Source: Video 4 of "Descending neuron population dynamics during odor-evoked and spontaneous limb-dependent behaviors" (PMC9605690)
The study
The authors image axons of many descending neurons (brain to ventral nerve cord) in the neck (cervical) connective of tethered adult female Drosophila behaving on a spherical treadmill, and relate activity to behaviour and odours.

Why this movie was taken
It is one of three behaviour-triggered averages (walking, resting, head grooming); this one is head grooming. Top left: side view of one example epoch, with time from behaviour onset (-1.0 to 4.0 s). The other five panels are Flies 1-5: two-photon coronal (x-z) cross-sections of the thoracic connective, expressing the calcium indicator GCaMP6s (and tdTomato for motion correction) by a brain-restricted driver. Colour is averaged %ΔF/F, blue low to red high, with a different scale per fly; the baseline is the first five frames of each epoch. A red dot at a panel's top left marks onset; when it turns cyan, few epochs remain and the panel holds an earlier average image. Acquisition was about 16 Hz; no scale bar.

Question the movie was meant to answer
Does activity in the connective change around head grooming onset, where and when, and how similar is it across flies?

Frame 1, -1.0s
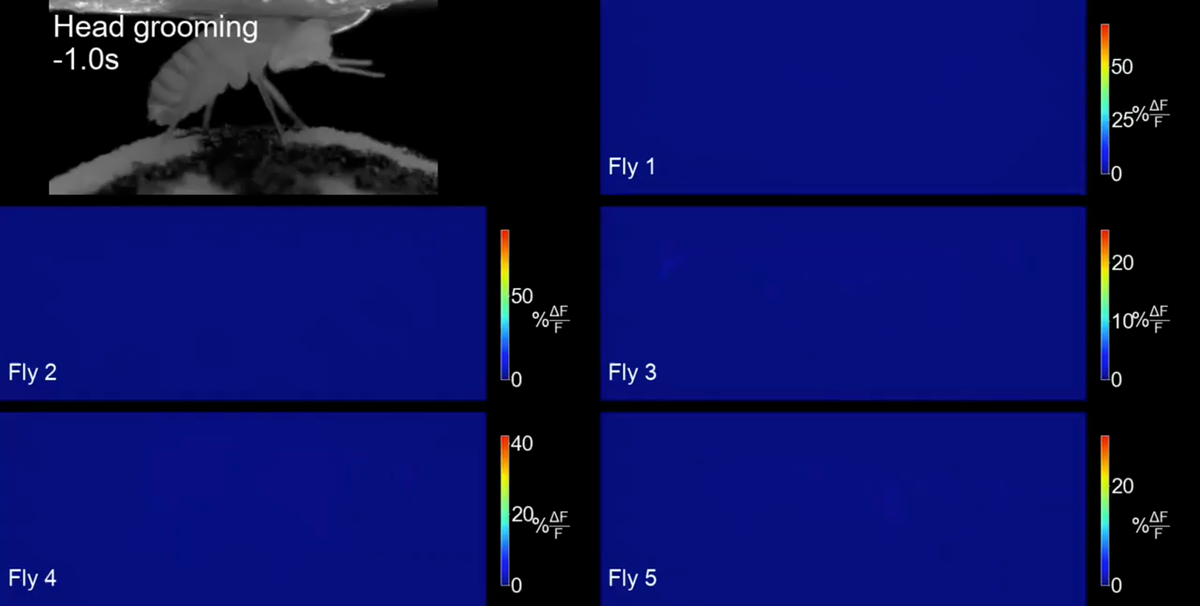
Descending neurons are the brain's main output to the body: most have cell bodies and dendrites in the brain, and their axons run through the neck connective to the ventral nerve cord, where leg motor circuits sit. A few are themselves sensory: DNx01 axons carry touch from the antenna down the same cable (PMC12222017). Each panel cuts across that cable, so an active axon should appear as a small spot. Spikes travelling down an axon open voltage-gated calcium channels, and GCaMP6s brightens as it binds the entering calcium. It rises over roughly a hundred milliseconds or more and decays more slowly, so it reports a smoothed, delayed version of firing. Because the driver is restricted to the brain, ascending axons sharing the connective should be largely silent here. The experiment asks which axons change activity as the forelegs begin sweeping the head, and whether the same ones do so in each fly.

One second before onset, the example fly stands on the ball with its forelegs already lifted and held out in front of the head, so it is perhaps between actions rather than fully at rest. All five connectives sit near zero, apart from barely visible flecks in Flies 3 and 5. These frames define the baseline, so flatness means no change yet, not silent neurons; tonic firing would be subtracted away.

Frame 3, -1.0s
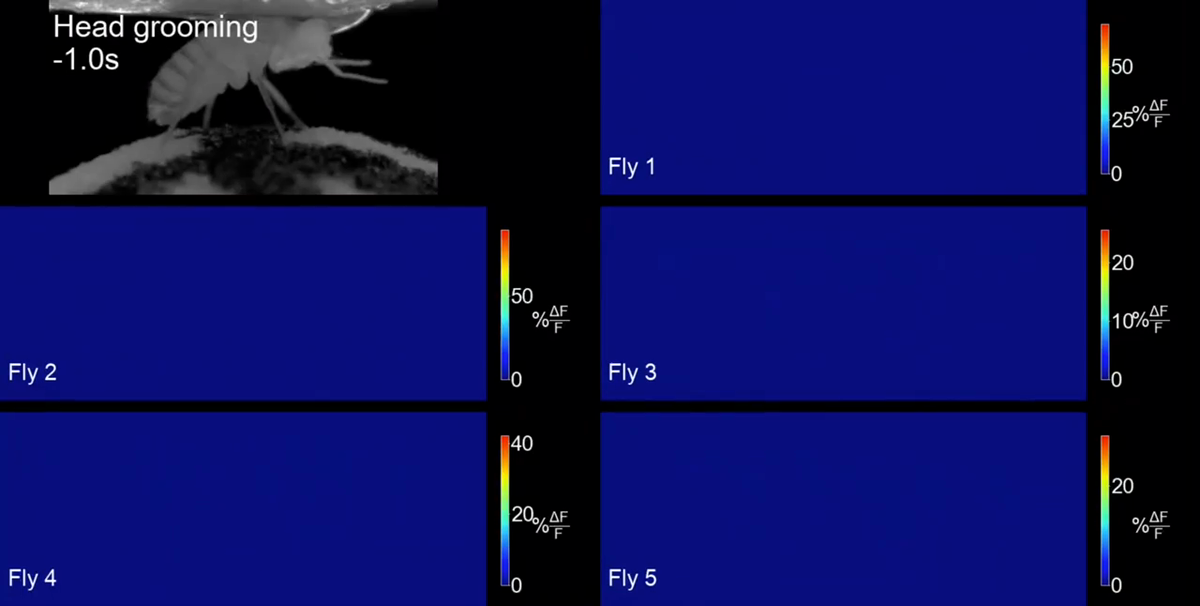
The descending axons show no change in any of the five flies, as expected while the clock still reads -1.0 s and these frames probably still belong to the baseline. The faint flecks noted in Flies 3 and 5 have faded into the background, so they were probably residual noise or chance fluctuation and should not be read as early activity of particular axons.

The example fly's raised forelegs have separated slightly, while its middle and hind legs stay planted on the ball. Its leg motor circuits are therefore not quiet, although the legs are not sweeping the head. This small movement belongs to one epoch, whereas each connective map averages many, so activity tied to it would be diluted unless it recurred at the same time before onset. The flat maps cannot show that descending neurons play no part in holding or moving the forelegs here.

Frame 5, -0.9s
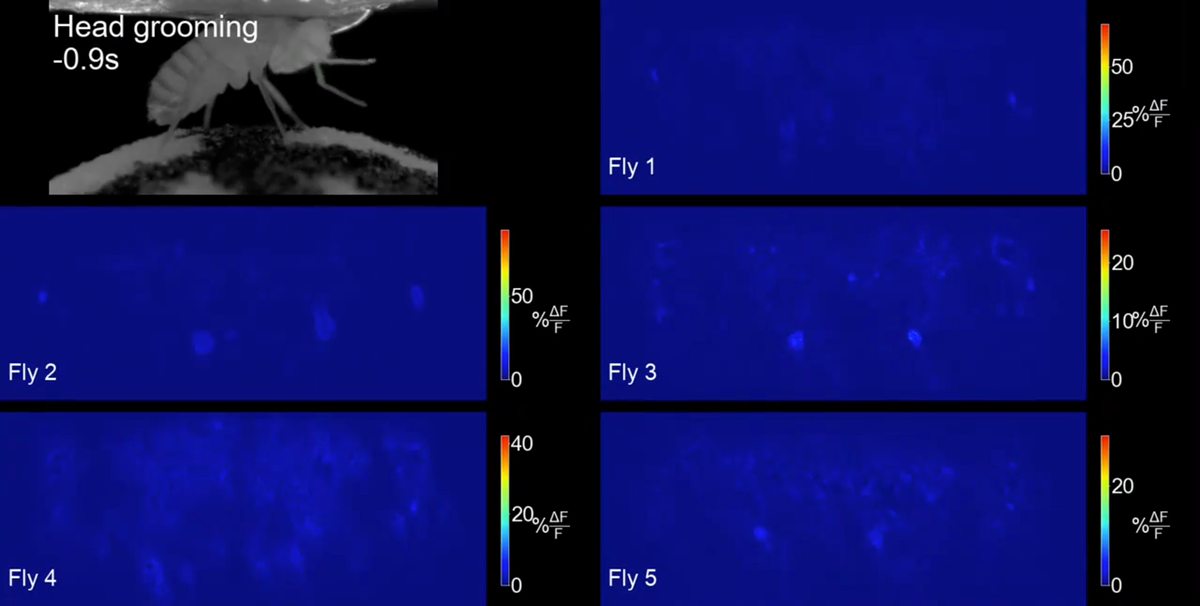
A small set of descending axons is now starting to carry more calcium, well before the defined onset. In Fly 2, two larger medial spots and a lateral spot near each edge brighten in place. Fly 3 has a pair flanking the midline, Fly 5 a fainter similar pair, and Fly 1 weak lateral spots. This rough mirror symmetry suggests left and right partners of the same descending types, although the maps cannot identify them. Fly 4 brightens more diffusely, by only about a percent; a similar haze appears in this fly as the baseline ends in the study's resting average, so it is probably residual noise or tissue movement rather than grooming drive.

The rises are only a few percent, but they grow at fixed positions, unlike the earlier flecks. They appear in the first maps that can depart from zero, so the true start could lie earlier, hidden in the baseline. The example fly's forelegs spread apart abruptly, one dropping, without sweeping the head. The axons may be reporting such movements, or preceding behaviour, rather than a grooming command.

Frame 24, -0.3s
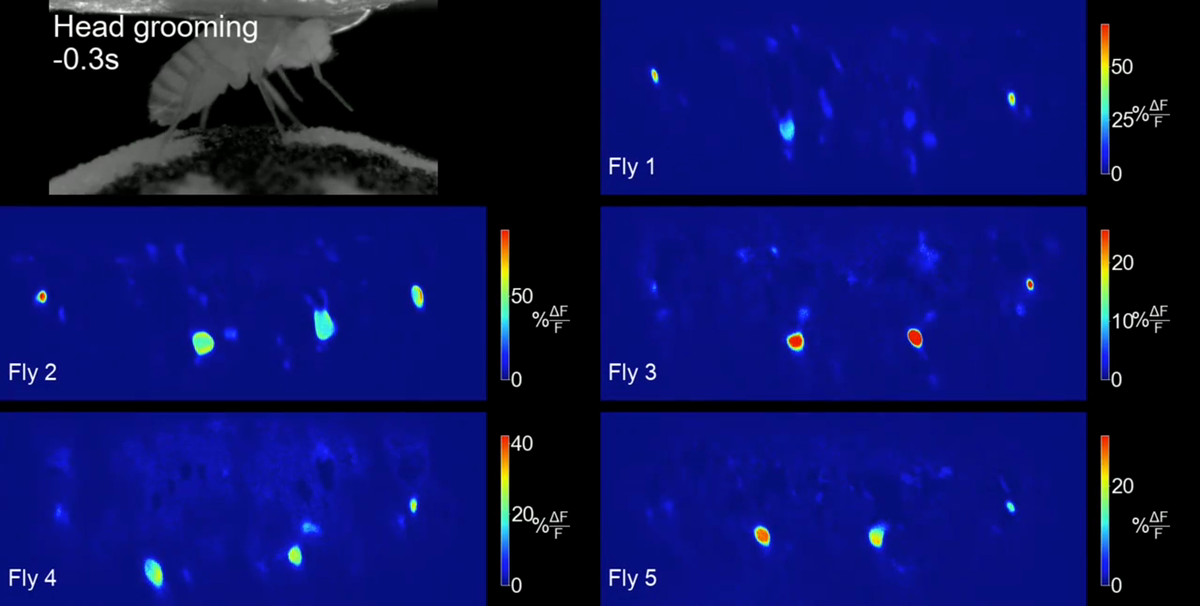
Within about 0.6 s, the weak early rises grow into strong calcium increases confined to a few descending axons. In Flies 2 to 5, two medial axons on either side of the midline brighten steadily at fixed positions, and Fly 3's reach their display limit by about -0.4 s. Small axons near the lateral edges join them, clearly on both sides in Flies 1 and 2 but mainly on one side in Flies 3 to 5. Fly 1's medial signal is also lopsided. Fly 4's haze now contains discrete axons, so tissue movement does not explain its rise.

Most of the cross-section stays low, pointing to a selective channel rather than general arousal. Averaging may blur abrupt firing that starts at different times into this smooth ramp, and slow GCaMP6s kinetics add to it. The example fly's forelegs close and part several times between -0.9 and -0.6 s, roughly every 0.13 s, which resembles foreleg rubbing, and then hang lowered without sweeping the head. Anterior grooming may therefore already be under way before the scored onset. These axons could drive the coming action, or carry antennal mechanosensory signals from earlier touches in other epochs; timing alone cannot decide.

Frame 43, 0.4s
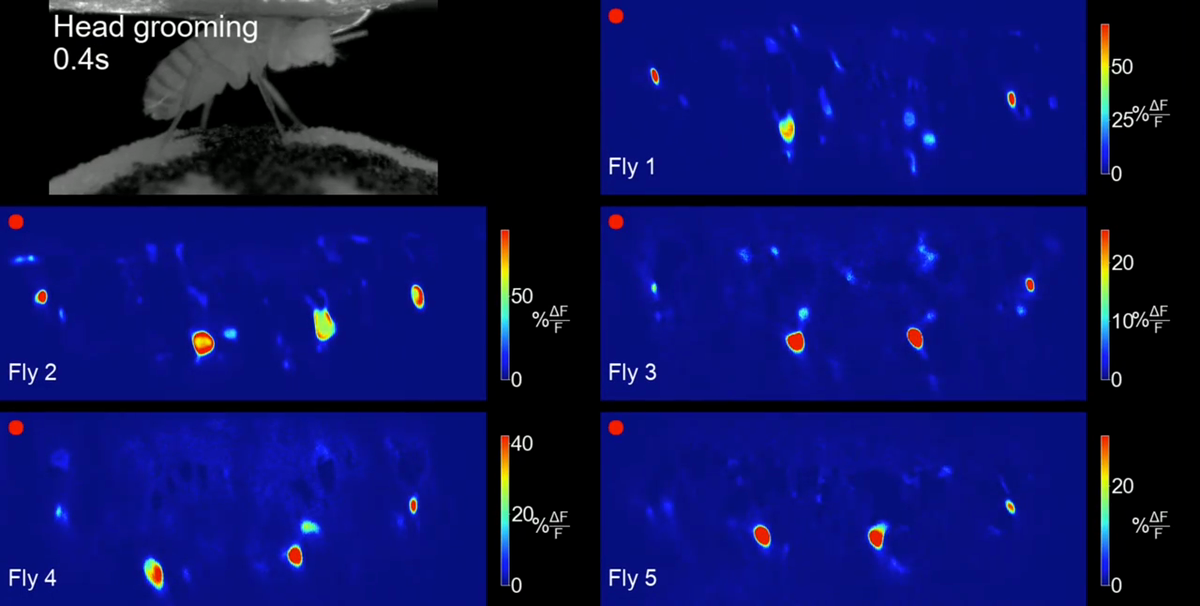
The fly has moved from preparation into head-directed foreleg movement, and the same descending axons keep accumulating calcium across onset. In the example epoch, the forelegs leave their lowered position just after 0.0 s, are up in front of the head by 0.1 s and stay near it at 0.4 s while the other legs support the body.

The medial axons of Flies 1, 2 and 4 climb steadily, with no obvious jump at onset, and Fly 4's approach their display limit. The pairs of Flies 3 and 5 are at or near that limit by onset, so further growth there is hidden. Weaker axons also strengthen, including small ones beside a medial axon in Flies 2 to 4, and a dorsolateral cluster emerges in Fly 2 around onset. Recruitment therefore broadens slightly but stays sparse.

Continued rise fits sustained firing, although GCaMP6s lag contributes. Repeated foreleg contact is a strong candidate input: in another recording from this study, a medial pair in the matching place is labelled as putative DNx01 antennal touch axons, and one member responds alone when mainly one antenna is contacted. A descending command could still add to the signal here.

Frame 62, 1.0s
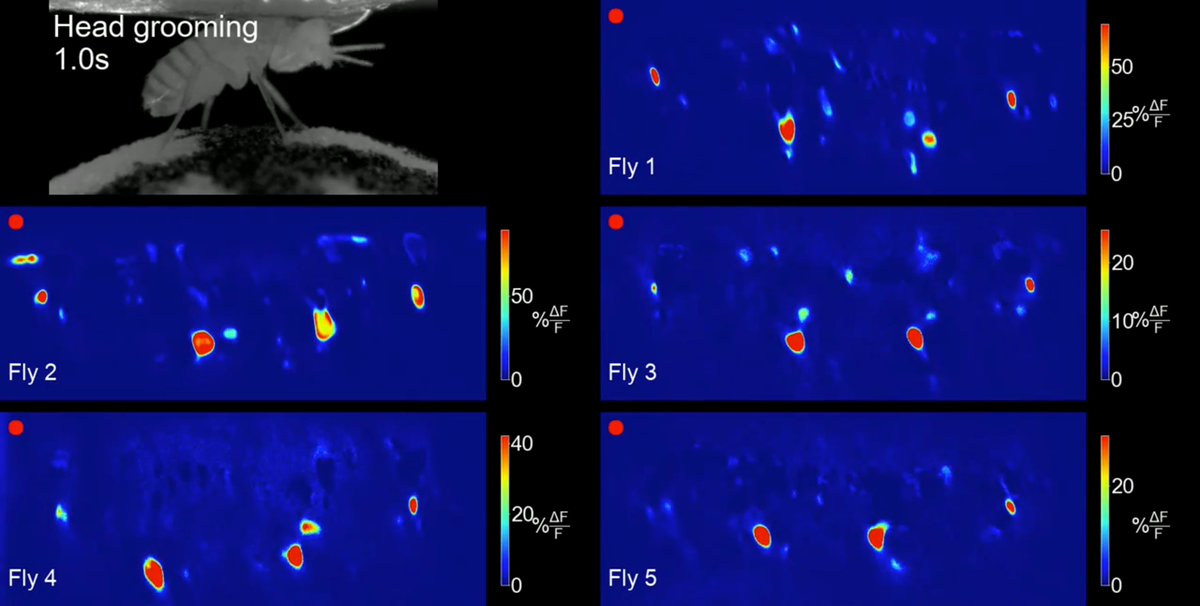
The descending axons now separate by time course: those that led the ramp hold high calcium, while several recruited later catch up. Fly 1's weaker medial axon climbs steeply, making the pair less lopsided, so its earlier asymmetry was partly a difference in timing or rate. Fly 2's dorsolateral cluster goes from weak to near the top of its scale, and a dorsal signal on the opposite side rises with it to about a third of the scale, so it probably has a weaker partner. The small axon beside one medial axon in Fly 4 also nears the top, and Fly 3's near-midline axon about doubles. The small neighbour of a medial axon gains moderately in Fly 3 and little in Fly 2, so the late rise is not a general gain increase. The main axons in Flies 3 to 5 sit at their colour limits, hiding any further rise.

The late axons probably receive different or delayed input, perhaps as grooming shifts between movements or head contacts accumulate. The example fly keeps its forelegs raised and moving before its head, so the sustained calcium accompanies continuing foreleg action.

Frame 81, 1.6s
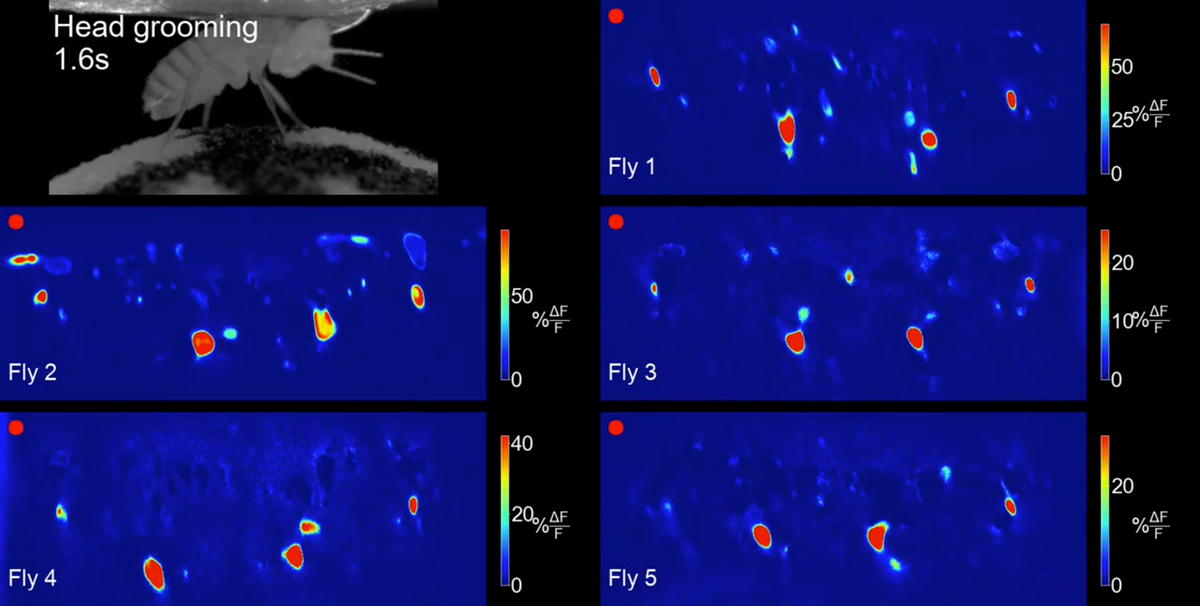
The established grooming-associated axons hold a plateau while recruitment spreads to slower or weaker ones. Fly 1's formerly weaker medial axon reaches the top of its scale and displayed symmetry with its partner. The weaker lateral axons in Flies 3 and 4 both climb, so part of the one-sidedness noted earlier was a lag. Fly 3's small near-midline axon, Fly 5's small dorsal axon and the one beside its medial axon also strengthen.

In Fly 2, large oval profiles gain a faint signal dorsolaterally on both sides, the right before the left, and Fly 3 shows a weaker similar pair. They are probably large-calibre axons. In the study's walking average the profiles at these places brighten strongly and persistently in both flies, so they look more like locomotor-related axons than escape axons that fire rarely. Their small rise here may be weak recruitment, but slight tissue displacement or fewer contributing epochs could also produce it.

The example fly continues moving its forelegs before its head on planted middle and hind legs, so the plateau fits repeated firing during ongoing grooming.

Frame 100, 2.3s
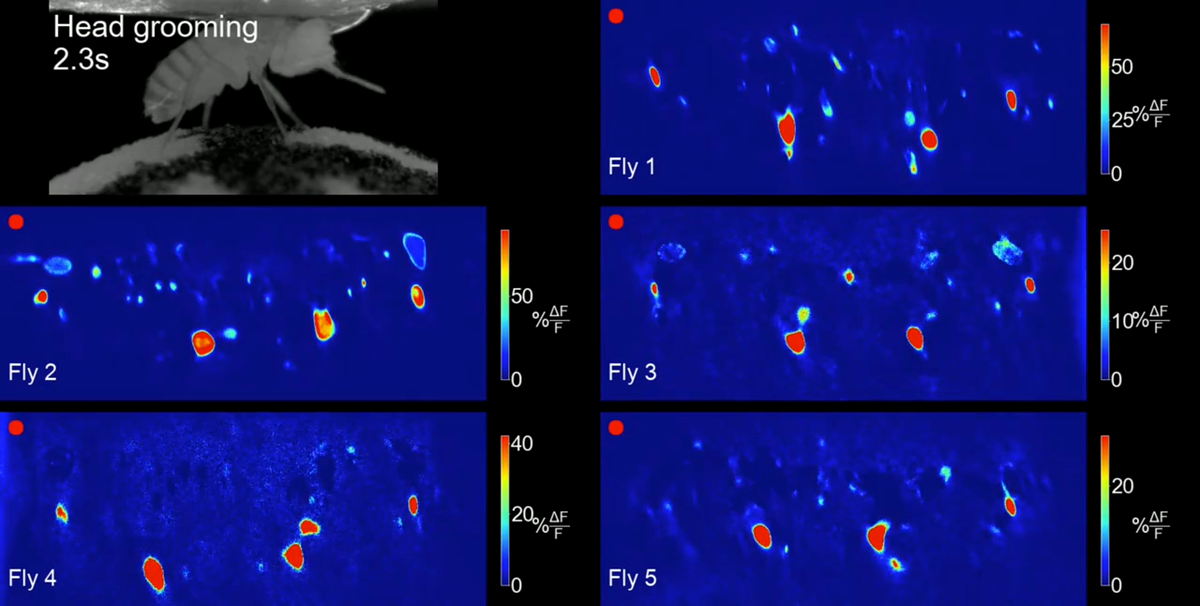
The core medial and lateral descending axons hold their plateau, so their grooming drive or touch input probably persists, while the average around them starts to change composition. Fly 2's late dorsolateral cluster slips slightly from about 2.0 s, then drops in two abrupt steps near 2.1 s and stays flat at about a third of scale, and its weaker partner on the opposite side drops at the same moments. GCaMP6s normally decays smoothly after firing stops, so steps shared by separate axons fit active epochs ending and leaving the average better than these axons shutting down.

Other axons keep rising, including the small axon beside a medial one in Fly 3, the weaker lateral axon in Fly 4 and several small axons in Fly 2. The large dorsolateral profiles also brighten in Flies 2 and 3, most in one of Fly 3's. Fly 4's grainier background and Fly 3's brightening edge suggest fewer epochs or tissue shift, so these weak gains remain uncertain. The example fly swings both forelegs down below its head near 1.9 s, lifts them again, and angles them down once more by 2.3 s, consistent with continued grooming.

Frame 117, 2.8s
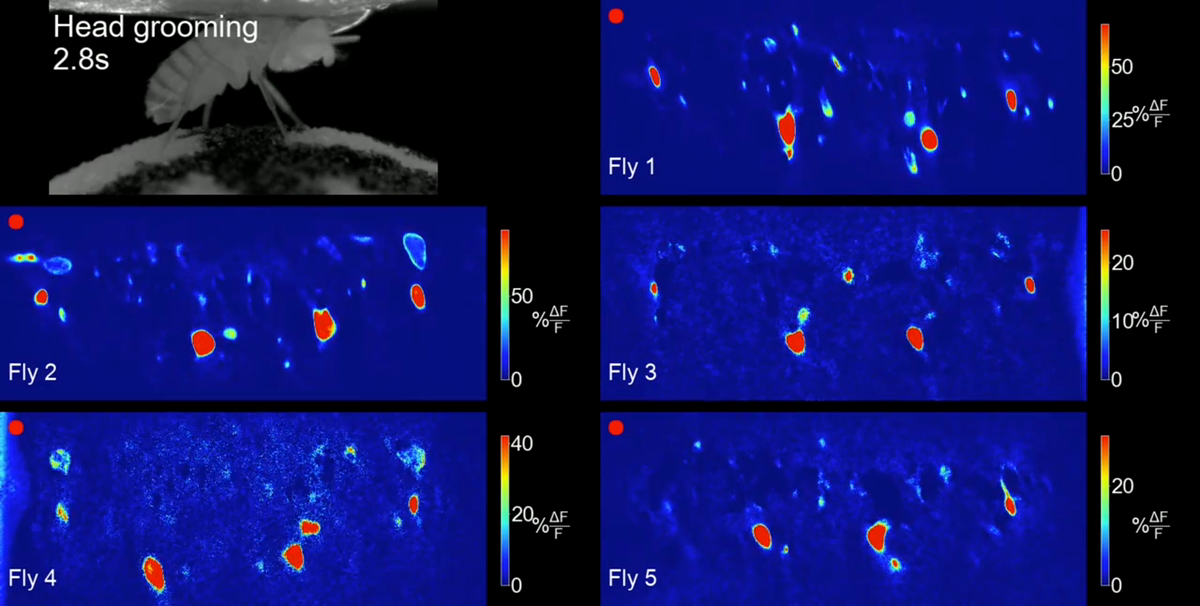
Grooming-associated calcium persists in the core descending axons, and Fly 2's medial axons rise to fill nearly all of their scale. Fly 2's late dorsolateral cluster brightens again from about 2.6 s, but its sharpest jump coincides with an abrupt drop to zero of small dorsal axons elsewhere in the same section. Opposite jumps at one instant are expected when one epoch leaves the average, so this return probably reflects which grooming bouts remain rather than the cluster switching on again. Fly 5's dorsal axon weakens more gradually, so some secondary axons may still change independently.

Fly 3's large dorsolateral profile loses most of its signal within about 0.1 s near 2.7 s, faster than GCaMP6s normally decays, and its onset marker disappears shortly after; Fly 4's grainy pair appears almost as abruptly. A changing epoch set or tissue shift explains these better than spiking in large axons. The example fly lowers and raises its forelegs repeatedly and ends with them before its head, consistent with continued grooming.

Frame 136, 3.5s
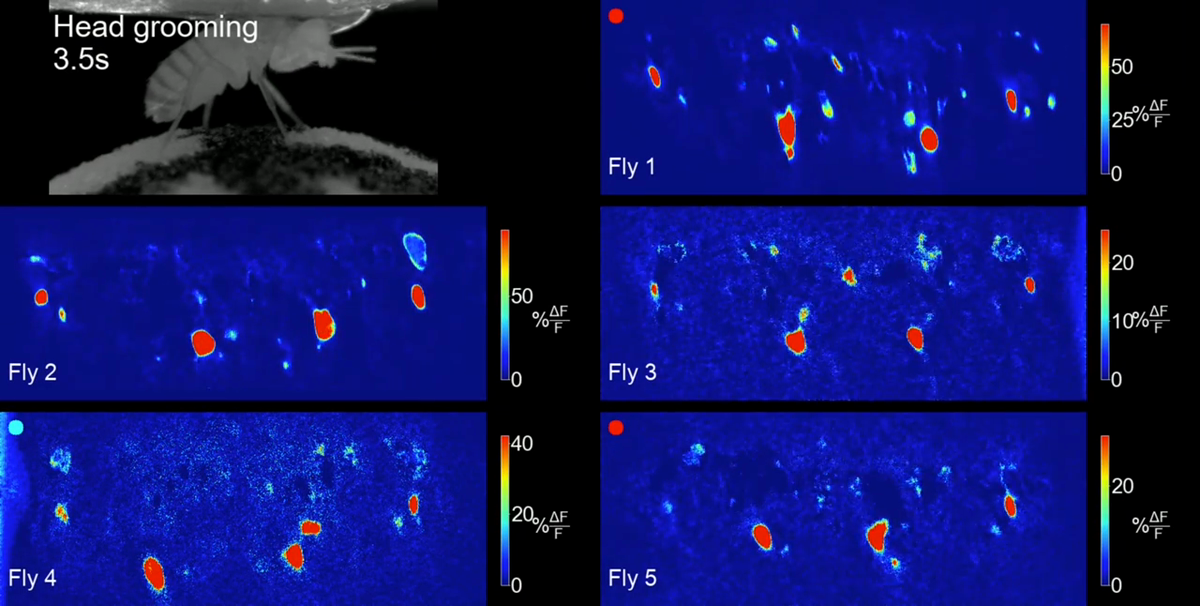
The core descending axons still hold their grooming plateau, while Fly 2's dorsolateral cluster disappears from the average. It stays high until about 3.0 s, then falls in sudden steps near 3.1 and 3.4 s. The neighbouring large profile drops at almost the same moments, small dorsal axons vanish near the first step, and the onset marker is lost at the second. These losses fit epochs dropping out, so they do not show that the cluster stopped firing. The lateral axon on that side stays bright and a small axon next to it strengthens steadily, so signal there is not lost in general.

Fly 3's small near-midline axon dips briefly and returns to the top of its scale, and the one beside its medial axon falls and recovers; its large dorsolateral profiles flicker and remain uninterpretable as spiking. Fly 4's average is held from about 3.0 s for lack of epochs, so its stillness is no longer evidence of sustained firing.

The example fly repeatedly extends and lowers its forelegs before its head, so rhythmic leg movements continue beneath steady core calcium. The slow indicator and averaging could hide any matching rhythm in firing.

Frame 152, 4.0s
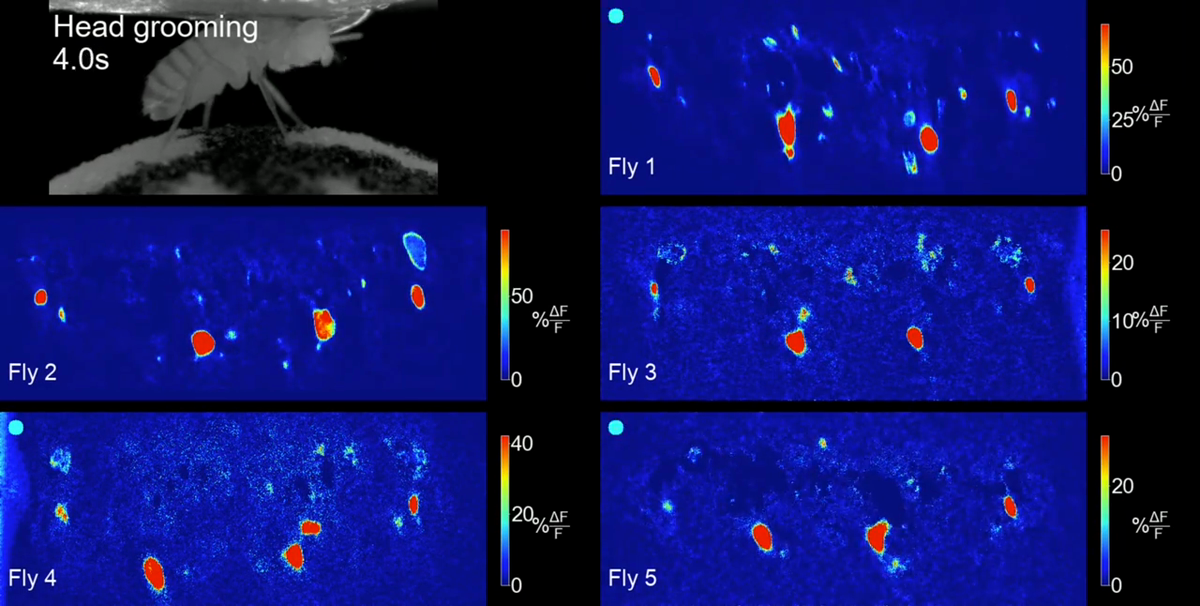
The core descending axons end the movie still loaded with calcium wherever the maps are still live. Fly 2's right medial axon slips below its colour limit over part of its profile, a modest decline that suggests weakening drive, a changed epoch set or an unresolved neighbour beside it; its left partner shows no such drop, although saturation could hide one. Fly 3's near-midline axon jumps down, up and down again to about 60% of scale between 3.5 and 3.7 s, which fits a few remaining epochs better than a smooth calcium decline. In Fly 5 a small dorsal axon brightens from about 3.7 s just as the one beside the medial axon steps down, so different epochs may now dominate there too.

Fly 3's map freezes from about 3.7 s and Fly 2's for the last few frames, although neither marker turns cyan, so along with Fly 4 their persistence then says nothing new. Flies 1 and 5 keep changing to the end; their markers turn cyan only in the final frame. The example fly lowers, extends and raises its forelegs again, so grooming has not ended. Across flies, the shared response is a sparse, roughly paired medial and lateral set that rises before onset and outlasts it. The maps alone do not show whether it commands grooming or reports its sensory consequences.

